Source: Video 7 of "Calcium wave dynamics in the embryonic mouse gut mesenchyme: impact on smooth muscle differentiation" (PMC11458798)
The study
The authors image calcium activity and spontaneous motility in embryonic mouse guts, and use drugs to test what these depend on and how they relate to smooth muscle differentiation.

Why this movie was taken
It is part of the drug tests, here with Y-27632, a Rho/ROCK inhibitor. Guts dissected from stomach to colon at E12.5 were cultured for 2 days (E12.5 + 2) with DMSO vehicle alone (control) or with 10 µM Y-27632; the concentration was then raised to 50 µM. Imaging is transmitted-light time-lapse under a binocular microscope, greyscale, with no fluorescent marker; the methods give 1 frame per second for about 2 min at 37 °C. One gut is shown at a time, in successive labelled clips: first "control sample", last "1h after increasing Y27632 to 50 uM". The printed clock (in seconds) appears to restart with each clip, so it does not run across the whole movie. Scale bar 500 µm.

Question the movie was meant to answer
Does Y-27632, present during culture or raised to a higher dose, change the spontaneous contractile activity of the gut compared with control, and if so, how?

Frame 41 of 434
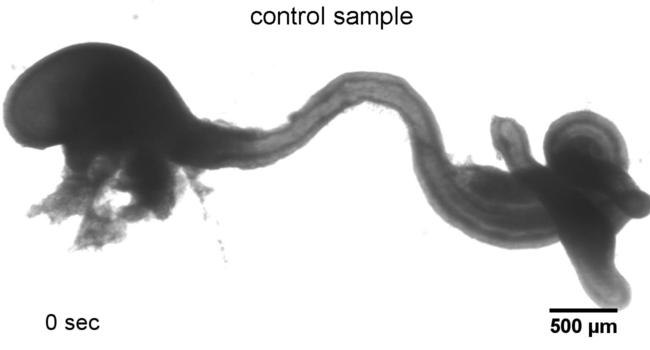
This is an embryonic mouse gut, vehicle-treated after two days in culture, running from the bulbous stomach through a slender intestine to overlapping distal loops. A short pale stub and a thicker blunt limb stick out among those loops; one may be the caecal bud and the other a cut end, but the overlap hides which. Ragged tissue still attached near the stomach is probably pancreas and mesentery. Stomach and overlaps transmit little light because they are thick, while the thinner midgut shows paired lines along its length, marking an inner epithelial tube wrapped in mesenchyme, where smooth muscle differentiates.

In other work, mouse gut contractions start at about E13.5 as circular-muscle waves that need no neural input [PMC8206791], so a gut of this age should be active. Calcium enters through L-type channels, spreads from cell to cell, probably via gap junctions, and activates myosin light-chain kinase, so a ring of constriction travels along the tube. Rho/ROCK restrains myosin phosphatase, keeping myosin phosphorylated and sustaining tension. Y-27632 could therefore weaken contraction even if calcium waves persist; chronic exposure could also alter muscle differentiation.

At 0 sec the control midgut is roughly 220 to 250 µm wide with a smooth outline and no constriction ring deep enough to recognise in a still. The gut could be between contractions or only weakly contracted; one frame cannot show whether it is active, so this is the reference shape for later movement.

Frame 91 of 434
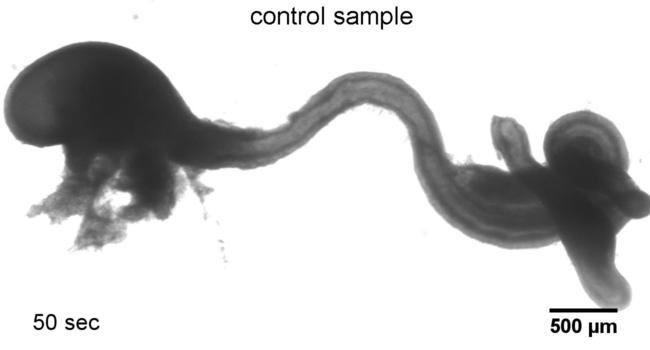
The control midgut is already contracting: shallow rings of circular muscle travel along its free bend toward the stomach. One enters the bend's distal side at about 13 sec and reaches its stomach side by about 20 sec, at roughly 75 µm/s. Two more follow, at about 33 to 42 sec and 40 to 46 sec, the last of them faster. Each ring draws both walls in, narrowing a tube about 240 µm wide by roughly 15 to 20 µm. That is under a tenth of its width, so it is easy to miss by eye. The ring's movement from place to place rules out drift or a passive tug and fits excitation handed from cell to cell, although calcium is not visible here.

The stomach contracts too. An inward dip of about 15 µm runs over the dome from near the pylorus toward the blind end between about 20 and 32 sec, at about 80 µm/s. The blind end bulges outward as the dip approaches, probably because luminal fluid is pushed ahead of it. A second dip sets off at about 45 sec. The tissue hanging beneath stays put. The distal loops show no comparable rings, though they are too dark and overlapped for a fair test.

The baseline for Y-27632 is therefore low-amplitude but clearly propagating motility.

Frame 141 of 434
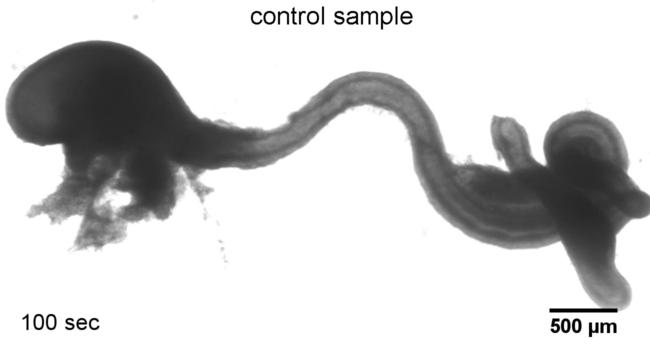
The control midgut pauses and then contracts in the opposite direction. From about 48 to 68 sec its bend stays relaxed and wide. At about 71 and then 75 to 79 sec two narrowings cross it almost at once, spreading away from the stomach too fast to time reliably, above roughly 100 µm/s. A third at about 86 to 90 sec pinches only the distal side of the bend, by about 20 µm, and does not spread far. By 97 to 100 sec another ring is starting at the stomach side. The reversal means that no fixed pacemaker at one end drives this segment. In embryonic chick gut, waves likewise run both ways from several starting sites [PMC5319669].

The gastric dip that began near the pylorus fades over the dome by about 60 sec. Another then appears beside the blind end near 65 sec and moves up over the dome toward the pylorus by about 85 sec, so the stomach reverses as well. The blind end draws in while the dip is beside it, bulges outward near 82 sec while the dome is indented, and settles back in after 90 sec. The bulge is probably the blind end filling passively as the muscle next to it shortens.

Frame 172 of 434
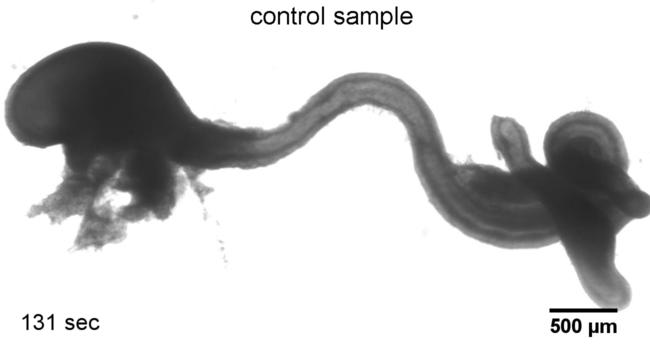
The control midgut fires a train of three contraction rings, all moving away from the stomach. They cross the free bend at about 97 to 109 sec, 106 to 117 sec and 115 to 124 sec, following one another by about 9 seconds, at roughly 75, 65 and 45 µm/s. Each narrows the tube by about 12 to 20 µm, and the tube between the rings re-widens. Such quick relaxation implies that myosin is dephosphorylated within seconds of a ring passing, so ROCK's restraint on myosin phosphatase does not hold tension for long here. In a calcium recording of an older cultured midgut from the same study, waves also pass about every 8 seconds, which supports calcium waves as the driver.

The stomach is quiet meanwhile. Its blind end stays drawn in and its dome full until about 122 sec, probably at rest rather than in a sustained contraction, because no dip crosses the wall. Then a new dip moves from the blind end up over the dome, and the blind end swells outward by roughly 15 to 20 µm by 131 sec. Stomach and midgut therefore contract on separate schedules. Trains, pauses and changes of direction make any simple rate misleading for comparison with the drug.

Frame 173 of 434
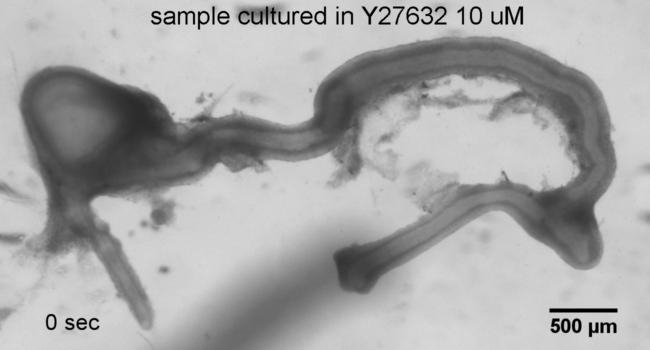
A different gut now appears, one that developed for two days in 10 µM Y-27632, so the change of shape is not a response over time. It kept the basic plan: a rounded stomach, probably with the oesophagus hanging from it, a long midgut loop around remnants of mesentery, a blunt caecal bud, and hindgut running to a cut end. The inner epithelial tube still runs continuously inside its mesenchymal wall, so this dose did not prevent tube growth or layering, though muscle differentiation cannot be read without a marker.

The midgut arch is roughly 300 µm wide, broader than most of the control midgut, and the stomach has a paler centre. Lower wall tension with ROCK inhibited could let the tube widen and the stomach fill with fluid, but differences between explants, regions compared or lighting could do the same. No tight constriction ring is present at 0 sec; whether this gut contracts must come from later movement.

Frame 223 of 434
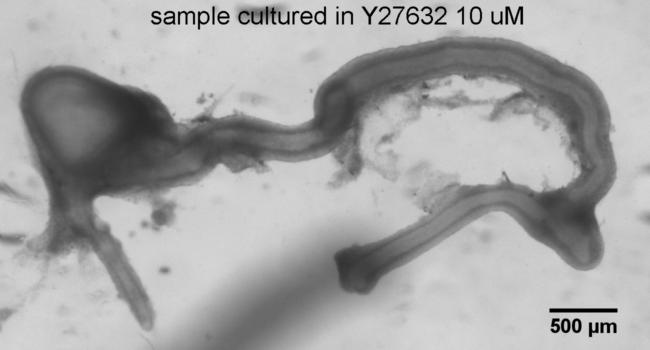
The gut raised in 10 µM Y-27632 contracts within its first 50 seconds (by frame count, because the printed clock is missing after 35 sec). In the proximal midgut, between stomach and arch, a stretch narrows by about 15 µm at 10 to 20 sec. At about 24 sec a second narrowing begins in the middle and splits: one ring runs toward the arch at about 30 µm/s, the other toward the stomach at about 60 µm/s. Splitting from an internal starting point fits an excitable muscle layer that can begin a wave at many sites. The broad arch narrows twice, near 10 sec and again at 43 to 50 sec, almost together over more than half a millimetre and by about 20 µm.

The stomach contracts at about 24 to 38 sec. The flank beside the oesophagus draws in by about 40 µm, the dome bulges by 20 to 30 µm, and both recover by about 40 sec. The pale centre dims by about a tenth at the same moment, probably because the wall thickens and fluid is displaced. Oesophagus and caecal tip barely move, so drift is excluded.

Two days at this dose have therefore not prevented contraction, its spread or relaxation. The gastric movement is at least as large as the control's, although muscle force cannot be read from shape.

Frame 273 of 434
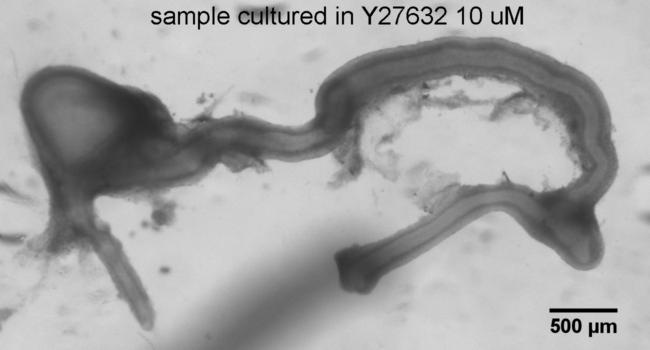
The gut cultured in 10 µM Y-27632 keeps sending contraction rings along its intestine. From about 56 to 80 sec a ring starts where the proximal midgut meets the arch and travels toward the stomach at about 25 µm/s, narrowing the tube by almost 20 µm. As it ends, another narrowing runs back toward the arch at about 30 µm/s between 79 and 88 sec, and more start behind it. The arch contracts again at 76 to 84 sec, about 34 seconds after its last narrowing, which is also the spacing of the first two. The limb just before the caecum narrows at 50 to 60 sec and again from about 86 sec, each time shifting toward the caecum. The waviness of the inner tube is thus the imprint of several shallow rings out of step with one another.

The stomach contracts a second time, from about 66 to 85 sec with its peak near 74 sec, repeating the inward flank, bulging dome and dimmer centre of the first. The caecal tip, hindgut and oesophagus keep their shape.

Calcium-activated myosin light-chain kinase probably still drives shortening despite this dose. ROCK would then be adjusting tension rather than being essential, although inhibition at 10 µM may be incomplete.

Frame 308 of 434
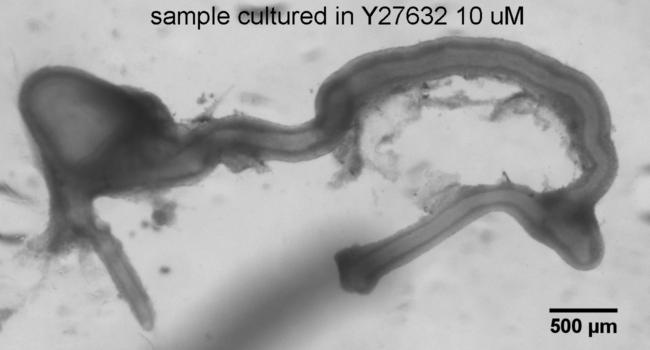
The stomach of the gut cultured in 10 µM Y-27632 contracts for a third time, after a relaxed interval. From about 118 sec (by frame count) the flank toward the oesophagus draws in by some 30 to 40 µm, most deeply near 126 sec, while the dome pushes outward by 20 µm or more; both are relaxing as the clip ends. The peaks near 30, 74 and 126 sec lie 44 and 52 seconds apart. Repetition of the same shape change, with oesophagus and attached tissue in place, points to a local band of gastric muscle that shortens and displaces luminal fluid into the relaxed dome.

In the proximal midgut another ring runs toward the arch between about 99 and 109 sec at about 35 µm/s. The arch narrows again near 110 to 114 sec, keeping its interval of some 33 seconds, and the limb by the caecum follows at about 121 to 125 sec. Caecal tip and hindgut hold their shape.

Regular recurrence, propagation and full relaxation all survive 10 µM. The stomach moves as much as the control's and the midgut rings are about as deep. Direct comparison of rates is unsafe, because the two guts show different stretches and only one of each was filmed.

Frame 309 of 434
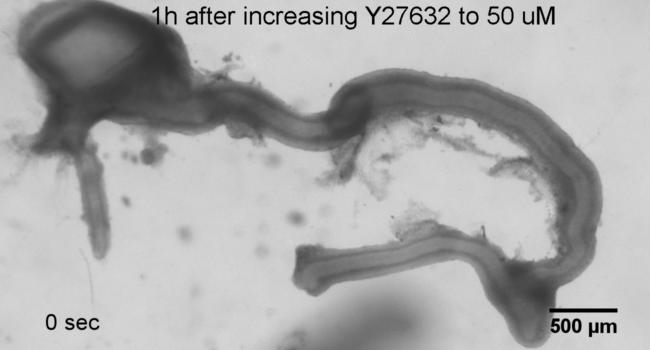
The same gut now seems to have spent an hour in 50 µM Y-27632: the mesentery remnants along the midgut and the clump beside the stomach match the previous clip. This makes a before-and-after comparison within one explant, though the hour between is unseen.

The midgut remains about as broad as before and its wall is continuous, so the higher dose has not visibly collapsed or greatly dilated it. Shallow ripples are still present along the arch and the limb near the caecum; a still cannot say whether they are contraction rings or the resting shape of the tube. The stomach's pale centre is wider, the oesophagus hangs differently and the hindgut lies straighter, but the whole gut has shifted, so handling explains these as well as lower tension does.

In rat lymphatic vessels, Y-27632 at 5 to 50 µM weakened phasic contractions and sometimes stopped them [PMC3978029], so this dose can matter to rhythmic smooth muscle. If contractions persist here, calcium-driven myosin activation probably suffices without much ROCK; if they stop, the 10 µM inhibition was probably incomplete, although 50 µM may also hit other kinases.

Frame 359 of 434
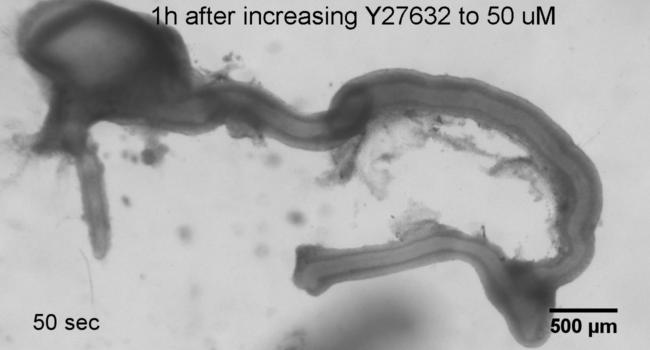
The gut still contracts after an hour in 50 µM Y-27632, and its rings still travel. As the clip opens, the middle of the proximal midgut narrows and splits into two rings; one runs toward the arch at about 30 µm/s, reaching it by 13 sec, the other toward the stomach at about 40 µm/s. At 24 to 30 sec another narrowing runs toward the stomach at about 70 µm/s. Each narrows the tube by roughly 10 to 15 µm. The arch narrows in separate patches, strongest at about 25 to 40 sec, and the limb by the caecum narrows at about 42 to 50 sec. The arch is not smooth at the start either, since one part is already narrowed at 0 sec.

The stomach contracts strongly from about 42 to 56 sec. The flank above the oesophagus draws in by about 35 µm, deepest near 48 sec, while the wall above it bulges and the pale centre dims by about a tenth and loses its sharp border. Oesophagus, caecal tip and hindgut stay within a few micrometres.

If myosin is being driven by calcium-activated light-chain kinase, it still suffices with ROCK more strongly inhibited, making incomplete inhibition at 10 µM a less likely explanation for the persistence. Force cannot be measured here.

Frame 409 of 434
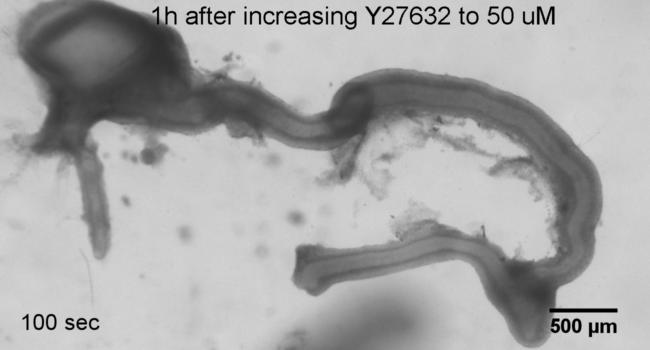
The gut in 50 µM Y-27632 goes through a second gastric contraction, and its intestine resumes travelling rings. The proximal midgut, quiet since about 30 sec, is entered near 90 sec by a narrowing from the arch side and by about 95 sec by one nearer the stomach. They draw together and meet at about 98 sec in a single narrowed stretch, nearly 20 µm deep, and neither is seen continuing past the other. In embryonic chick gut, waves that meet annihilate each other [PMC5319669], probably because muscle just excited cannot fire again at once; the same may be happening here.

The arch narrows in patches at about 60 to 86 sec and is mostly relaxed by 95 sec. The limb by the caecum narrows between about 76 and 90 sec, again toward the caecum.

The stomach relaxes from its last contraction by about 60 sec and contracts again from about 85 to 100 sec. The flank above the oesophagus draws in by 25 to 35 µm, deepest near 91 sec, as the pale centre softens and dims. This comes 43 seconds after the previous peak, close to the intervals of 44 and 52 seconds at 10 µM. Excitation, spread and relaxation can therefore still cycle despite stronger ROCK inhibition, though reduced force cannot be excluded.

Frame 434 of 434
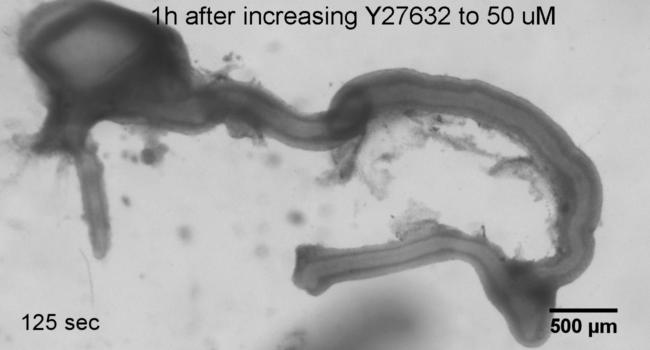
The midgut sends out another pair of contraction rings in 50 µM Y-27632. The stretch where the last two met stays narrowed for several seconds, and from about 107 sec two rings leave it. One runs toward the arch at about 30 µm/s, arriving near 115 sec, and the other toward the stomach at about 55 µm/s. A wave that starts mid-tube and leaves in both directions shows that this segment can pace itself, independent of its ends. The bend where it joins the arch then narrows at about 114 to 122 sec, and patches farther along the arch narrow at about 115 to 125 sec, giving the bumps and the wavy inner tube. Hindgut, caecal tip and mesentery stay put.

The stomach has relaxed by about 110 sec and stays so, with its pale centre bright and angular again. The clip ends before its next contraction would be due.

Calcium-driven myosin activation probably still cycles with ROCK strongly inhibited, and the rings still start, spread and relax. The movie therefore argues against ROCK being indispensable for spontaneous contraction or its propagation, but single guts and brief clips cannot exclude modest changes in force, rate or speed.

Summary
In other work, circular smooth muscle of the embryonic gut contracts without needing nerves. Calcium enters and spreads between cells and activates myosin light-chain kinase, while ROCK restrains myosin phosphatase and so sustains tension. Calcium and myosin were not visible here; only the shape of the gut was.

The control gut was active. Shallow rings, under a tenth of the tube's width, crossed the free midgut bend toward the stomach in the first 46 sec, paused, then ran away from the stomach, ending in a train of three about 9 sec apart (45 to 75 µm/s). Dips also travelled over the stomach in both directions, and its blind end bulged as they passed the dome.

A different gut, raised in 10 µM Y-27632, contracted from the start. Rings ran both ways along its proximal midgut, the arch narrowed about every 33 sec, and the stomach contracted near 30, 74 and 126 sec (by frame count).

Apparently the same gut, after an hour at 50 µM, still sent out rings, some splitting from one site (0 to 13 and 107 to 116 sec) and two meeting at 98 sec. Its stomach contracted near 48 and 91 sec.

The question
The movie answers it largely: Y-27632, at 10 µM during culture or 50 µM for an hour, did not abolish spontaneous contraction or stop it travelling. Frames 91, 141 and 172 give the control waves; 223, 273 and 308 show waves and three gastric contractions at 10 µM; 359, 409 and 434 show both at 50 µM. The rings were similar in depth in all three clips, roughly 10 to 20 µm, and the stomach flank moved 35 to 40 µm in the drug against about 15 to 35 µm for the control's wall. The movie's opening title states the authors' own conclusion, that the drug does not alter early myogenic motility, and no gross change seen here contradicts it.

ROCK therefore seems dispensable for starting, spreading and relaxing contractions in this gut, if the drug penetrated and acted. My confidence that waves persist is high. Whether rate, speed or force changed modestly is open: force is not visible, different stretches were compared, and there is one gut per condition.

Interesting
1. Rings in the control bend reversed direction within a minute, and in the drug-treated gut they split from, or met at, points along the tube. Muscle with many possible starting sites and a refractory period would do this, as in embryonic chick gut [PMC5319669]. The movements are clear, the cause is a guess. Calcium imaging along a whole segment would show whether starting sites wander and waves annihilate.

2. Many proximal rings in the drug moved at 25 to 40 µm/s, slower than most in the control bend, though others reached 55 to 80. Loss of ROCK might slow spread, or the proximal midgut may simply conduct more slowly. Confidence in a drug effect is low. Speeds measured in the same segment before and after the drug, in many guts, would settle it.

3. The drug-treated midgut and stomach contract while the hindgut and caecal tip stay within a few micrometres, apart from slow drift. Contractility may mature later there, or those regions may have been between contractions. The difference is clear in these clips, its cause is not. Longer recordings with a calcium reporter, plus actin staining along the gut, would separate absent calcium waves from waves without shortening.

